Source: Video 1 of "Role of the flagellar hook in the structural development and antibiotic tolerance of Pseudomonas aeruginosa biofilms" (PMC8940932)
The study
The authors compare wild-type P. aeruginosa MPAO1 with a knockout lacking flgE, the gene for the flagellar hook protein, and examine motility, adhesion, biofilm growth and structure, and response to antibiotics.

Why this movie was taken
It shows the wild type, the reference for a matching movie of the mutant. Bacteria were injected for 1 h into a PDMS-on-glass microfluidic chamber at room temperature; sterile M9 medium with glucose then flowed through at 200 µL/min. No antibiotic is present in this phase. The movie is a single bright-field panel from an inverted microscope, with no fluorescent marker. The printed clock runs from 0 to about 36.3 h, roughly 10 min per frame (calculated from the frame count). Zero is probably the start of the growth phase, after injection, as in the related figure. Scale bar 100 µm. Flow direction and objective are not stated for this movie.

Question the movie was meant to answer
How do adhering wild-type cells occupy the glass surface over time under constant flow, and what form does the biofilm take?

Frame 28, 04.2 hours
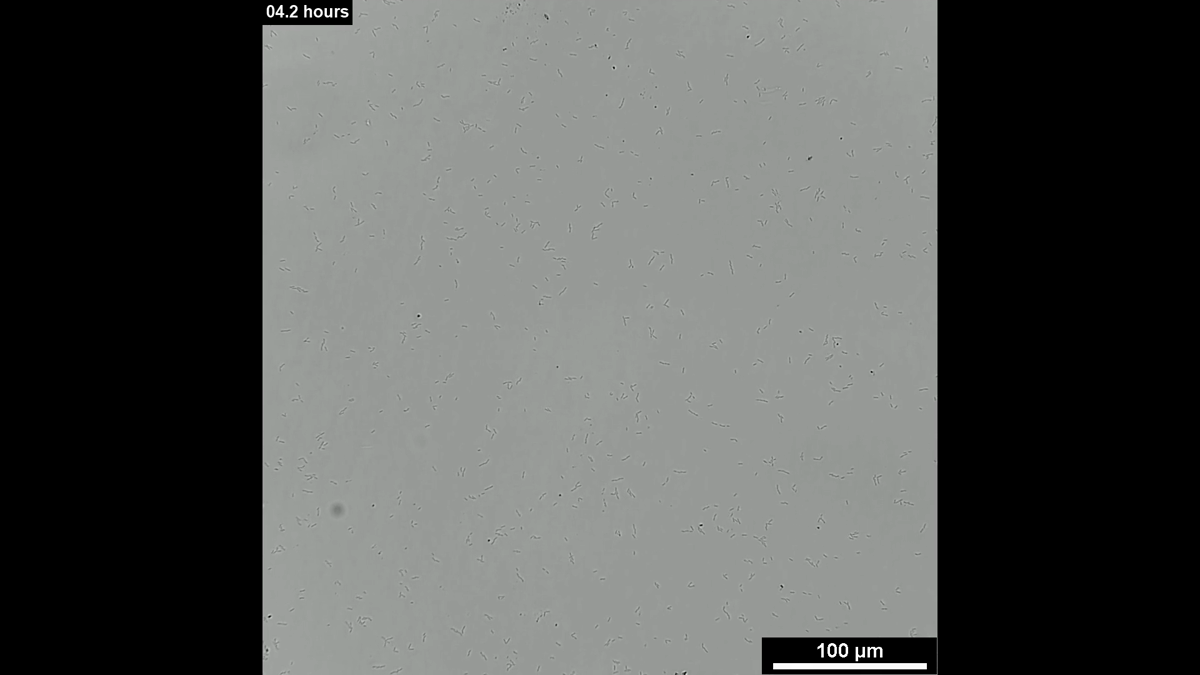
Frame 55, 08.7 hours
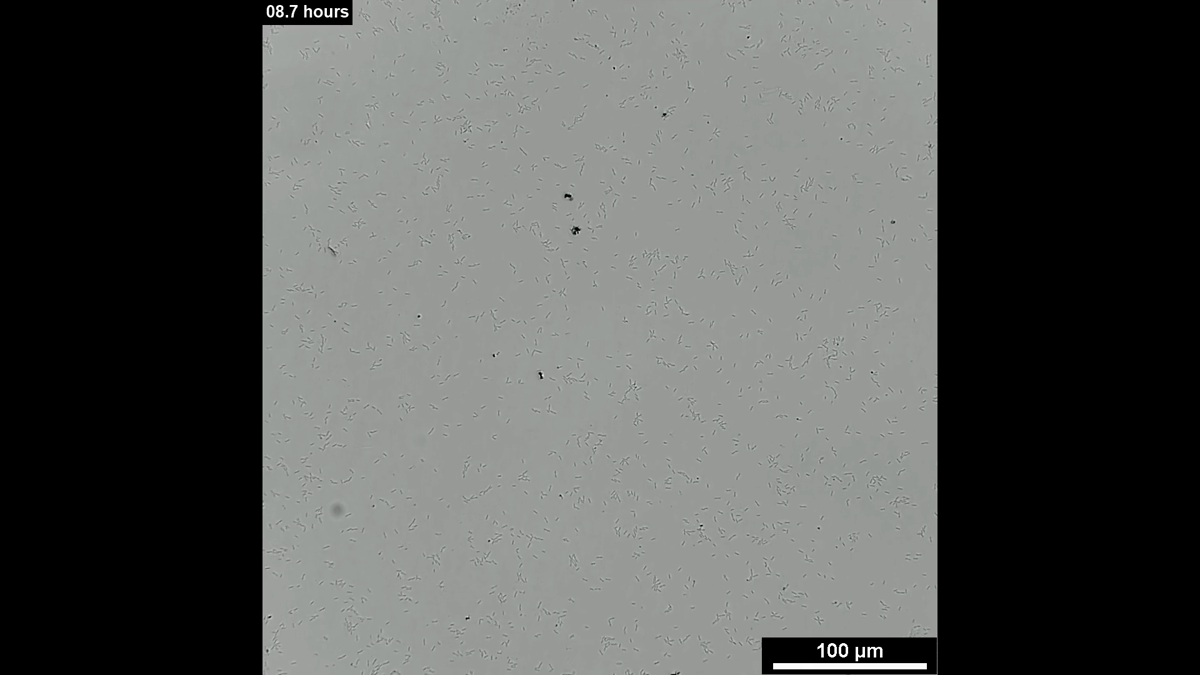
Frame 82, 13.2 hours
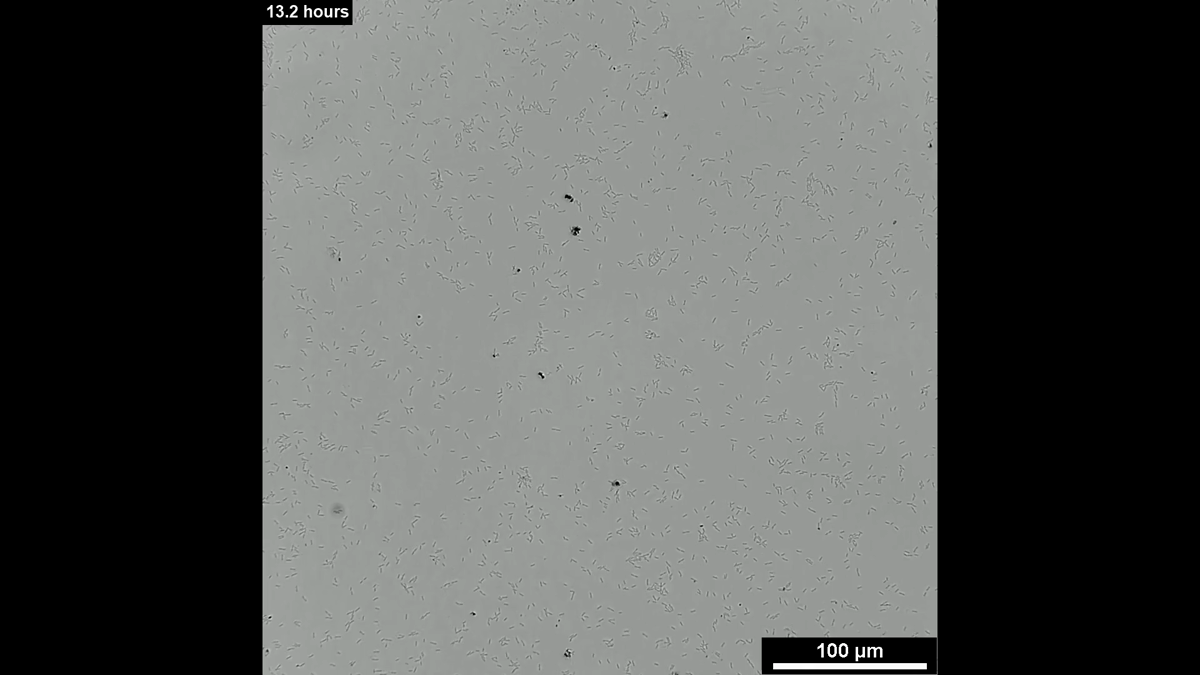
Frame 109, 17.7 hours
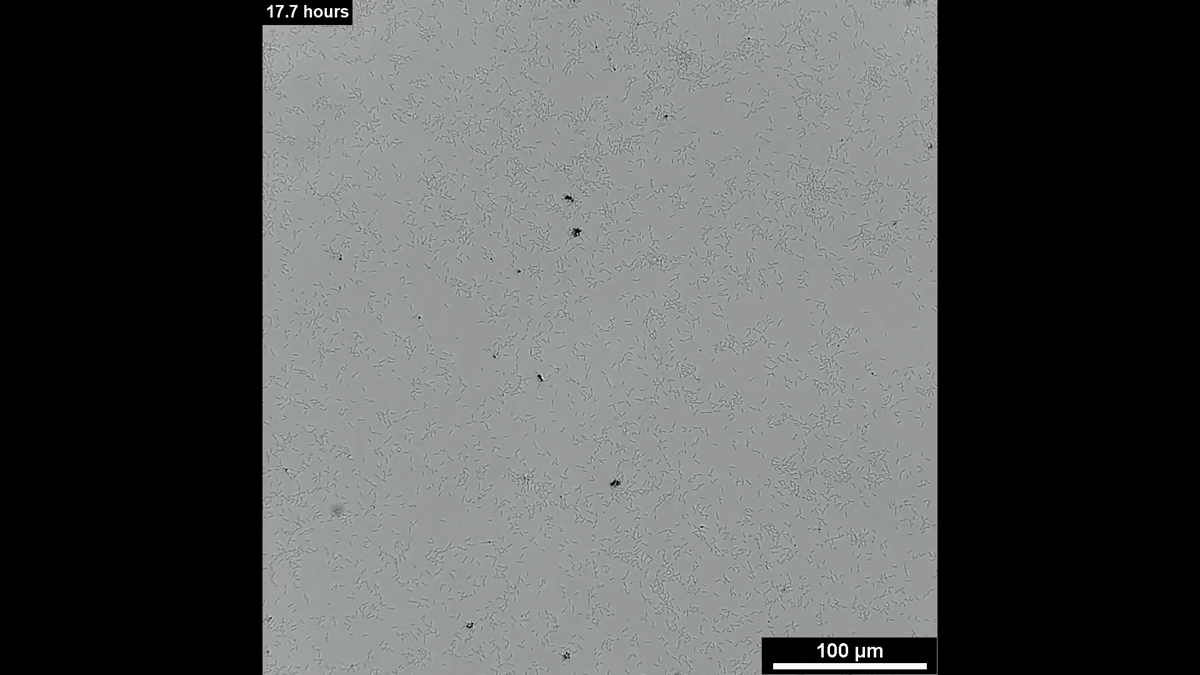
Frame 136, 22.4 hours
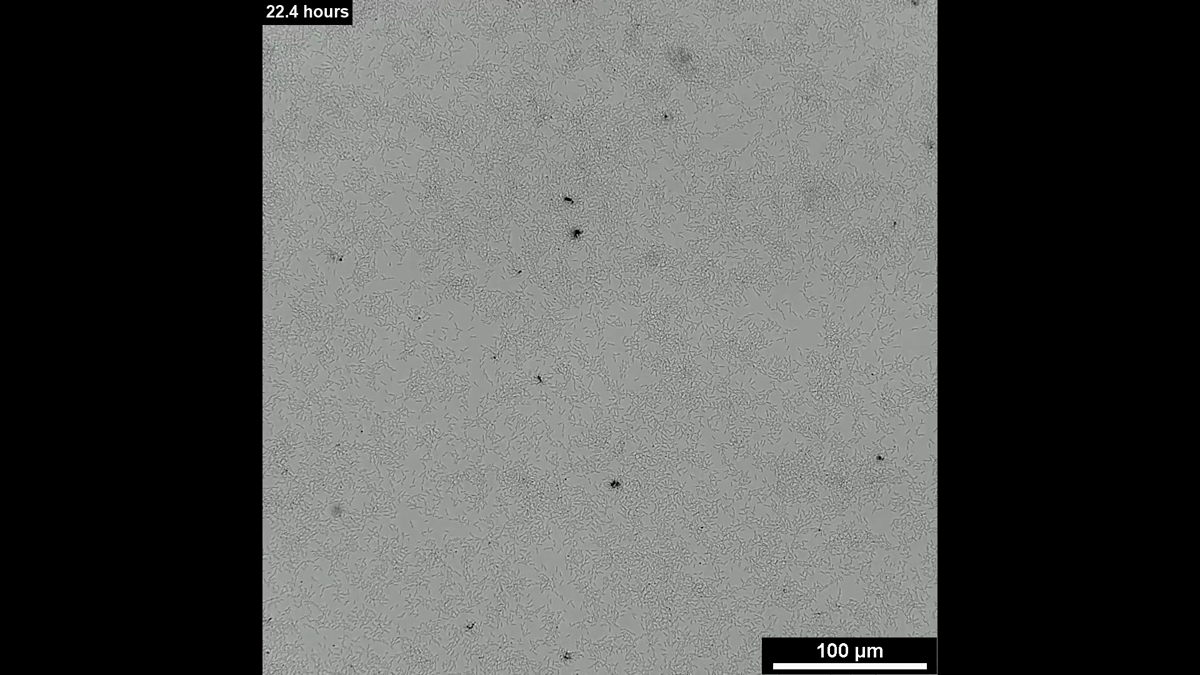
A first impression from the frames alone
Surface population pauses at low coverage, then resumes growth. Seen: density rises until about 9.7 h, stays nearly flat until about 12.5 h, then roughly doubles by 17.7 h, while most glass is bare throughout. Crowding therefore cannot explain the stall. Position retention was lowest during the pause but recovered only slightly when growth resumed, so a switch from leaving to staying after division may not be the whole story. Inference: possible causes are a bout of coordinated departure, a temporary fall in division rate, or a chamber-wide disturbance (flow, temperature, medium). Established: surface division in this species can give daughters with different cyclic-di-GMP and different tendencies to leave.

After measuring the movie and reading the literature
Attached bacteria keep growing while their numbers stall
In 1 of 2 films of normal Pseudomonas bacteria on glass under flow, the attached population almost stops rising for about three hours although measurable cells keep enlarging at an unchanged rate, which implies that cells are lost about as fast as they are made; neither of 2 films of a flagellar-hook mutant shows the stall, and no cell was followed leaving.

Two facts limit this report first. The other wild-type movie does not pause (0 of 1; 0.134/h, interval 0.062-0.231). And no cell was followed leaving: frames are 10 min apart and no effluent was counted.

Wild-type P. aeruginosa on glass under flow should accumulate while most glass is bare. In this field coverage grows at 0.225/h, then falls to 0.012/h from 9.5 to 12.5 h and recovers to 0.192/h. All four quadrants flatten, at every threshold tried. Integrated darkness, which piling-up affects less, slows to 0.025/h, a near-stop and not a complete one. Clock, drift, contrast and frozen frames do not account for it. The observation stands, for one field.

Growth of single cells separates the first reader's causes. Cells that stay put enlarge at 0.24-0.27/h in the pause, as before it. Displaced cells enlarge too; debris does not. Lengths do not shift, so the cells are presumably dividing. In the 10x mutant movie the same kind of estimate, 0.34/h, agrees roughly with net gain, 0.305/h. In the paused field the two part by about 0.22-0.24/h. Net loss is the likely remainder: an inference from the balance, limited to isolated cells.

What drives the loss is untested. A special bout of daughters leaving finds no support in the fate counts: the sister was missing in 27 of 36 halvings in the pause, 13 of 20 before and 22 of 32 just after. Turnover peaks in the pause and then more than halves, but mutant turnover peaks likewise without a pause, so it mostly shows movement. A slow change of flow, with no published log, is not excluded.

Neither mutant movie pauses (0 of 2). Flagellar rotation is known to help cells leave under flow (PMC12802323), so a flagellum-assisted exit is possible. But only one of two wild-type movies pauses, and mutant cells at 10x also enlarge somewhat faster, so the authors' faster mutant growth keeps support.

Fig. 4B plots a wild-type slowdown between 10 and 15 h that the text leaves unremarked. It may include this chamber, so it is not independent support. Lee et al. (PMC7042694) already reported surface populations held flat by detachment despite division, as an initial lag. What remains is the same balance interrupting growth already under way, in one field: a new case of a known kind. Tracking at 1 min with both strains in one chamber and flow logged would decide between biology and the rig.

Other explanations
1. Fall in growth or division rate: about 10%. For: the 9.2-12.3 h value is up to 0.06/h below the 13-17 h value, and the estimate uses only isolated, trackable cells (43-38% of isolated cells stay in place), so crowded cells are untested. Against: a fall from about 0.25 to 0.02/h is excluded in the cells measured; moving cells and lengths agree.
2. Chamber disturbance (flow, medium) that raised loss: about 35% as trigger, raised because the pause is in 1 of 2 wild-type movies. For: no flow or temperature log published. Against: loss climbs from about 4 h and declines gradually to 17 h, without a step; a cooling should slow elongation, and did not. A slow flow change fits.
3. Cells piling up so that area misses growth: under 5%. Against: integrated darkness also nearly stops.
4. Imaging artefact: under 3%.
5. Crowding: under 3%; about 4% cover, and growth resumes at higher cover.
6. A rise in post-division leaving confined to the pause: about 20%. The fate counts do not show it; those counts are small and twitching counts as absence.

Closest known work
Nearest: PMC7042694 (Lee et al. 2020; passages opened). PAO1 and PA14: surface population stays constant for about 10-20 h despite division and attachment because detachment offsets them, then rises exponentially. Same: loss cancels continuing division, with a later rise. Differs: there it is an initial lag; here coverage had already risen about fourfold. What is left as new is only that timing, in one field.
PMC12802323 (opened): flagellar rotation promotes departure under flow, median residence 2 min WT and 4.8 min fliC mutant. Differs: freshly landed cells at 800/s, no population pause.
PMC12844980 (opened): S. aureus growth, exodus, regrowth; a true drop in cover, other species.
PMC7949062 (opened): self-made factor releases attached cells in static assays; possible trigger, untested.
PMC9075953 (opened): daughters unequal in c-di-GMP, citing Laventie 2019, which was not opened; no pause in passages read.
PMC6615863 (abstract only).

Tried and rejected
Measurements against the reading: no pause in V5; mask turnover and disappearance are no proof of departure, since V6 mutant disappearance peaks at 0.43 at 11.3 h while net gain is 0.31/h; sister-missing fractions are not higher in the pause than after; mass slope excludes a complete stop; WT elongation at 40x (0.37-0.43/h) disagrees with 10x (0.24-0.30/h), and V6 net gain at 9.3 h (0.37/h) exceeds its elongation (0.26/h), so absolute rates are uncertain and only windows within a movie are compared.
The earlier version's claim that part of the mutant's 'faster growth' is retention, based on 40x values, is withdrawn as a conclusion after a check. Its '45% flagellum-dependent' is lowered to 30%.
Also rejected: first segmentation run without output; automatic division rates, far too low (0.02-0.16/h); lags of 2-3 frames, biased against dividers; elongation after 18 h, merged objects; mutant 10x coverage after about 15 h, aggregates out of focus. The V2 pixel scale used in a check was approximate.

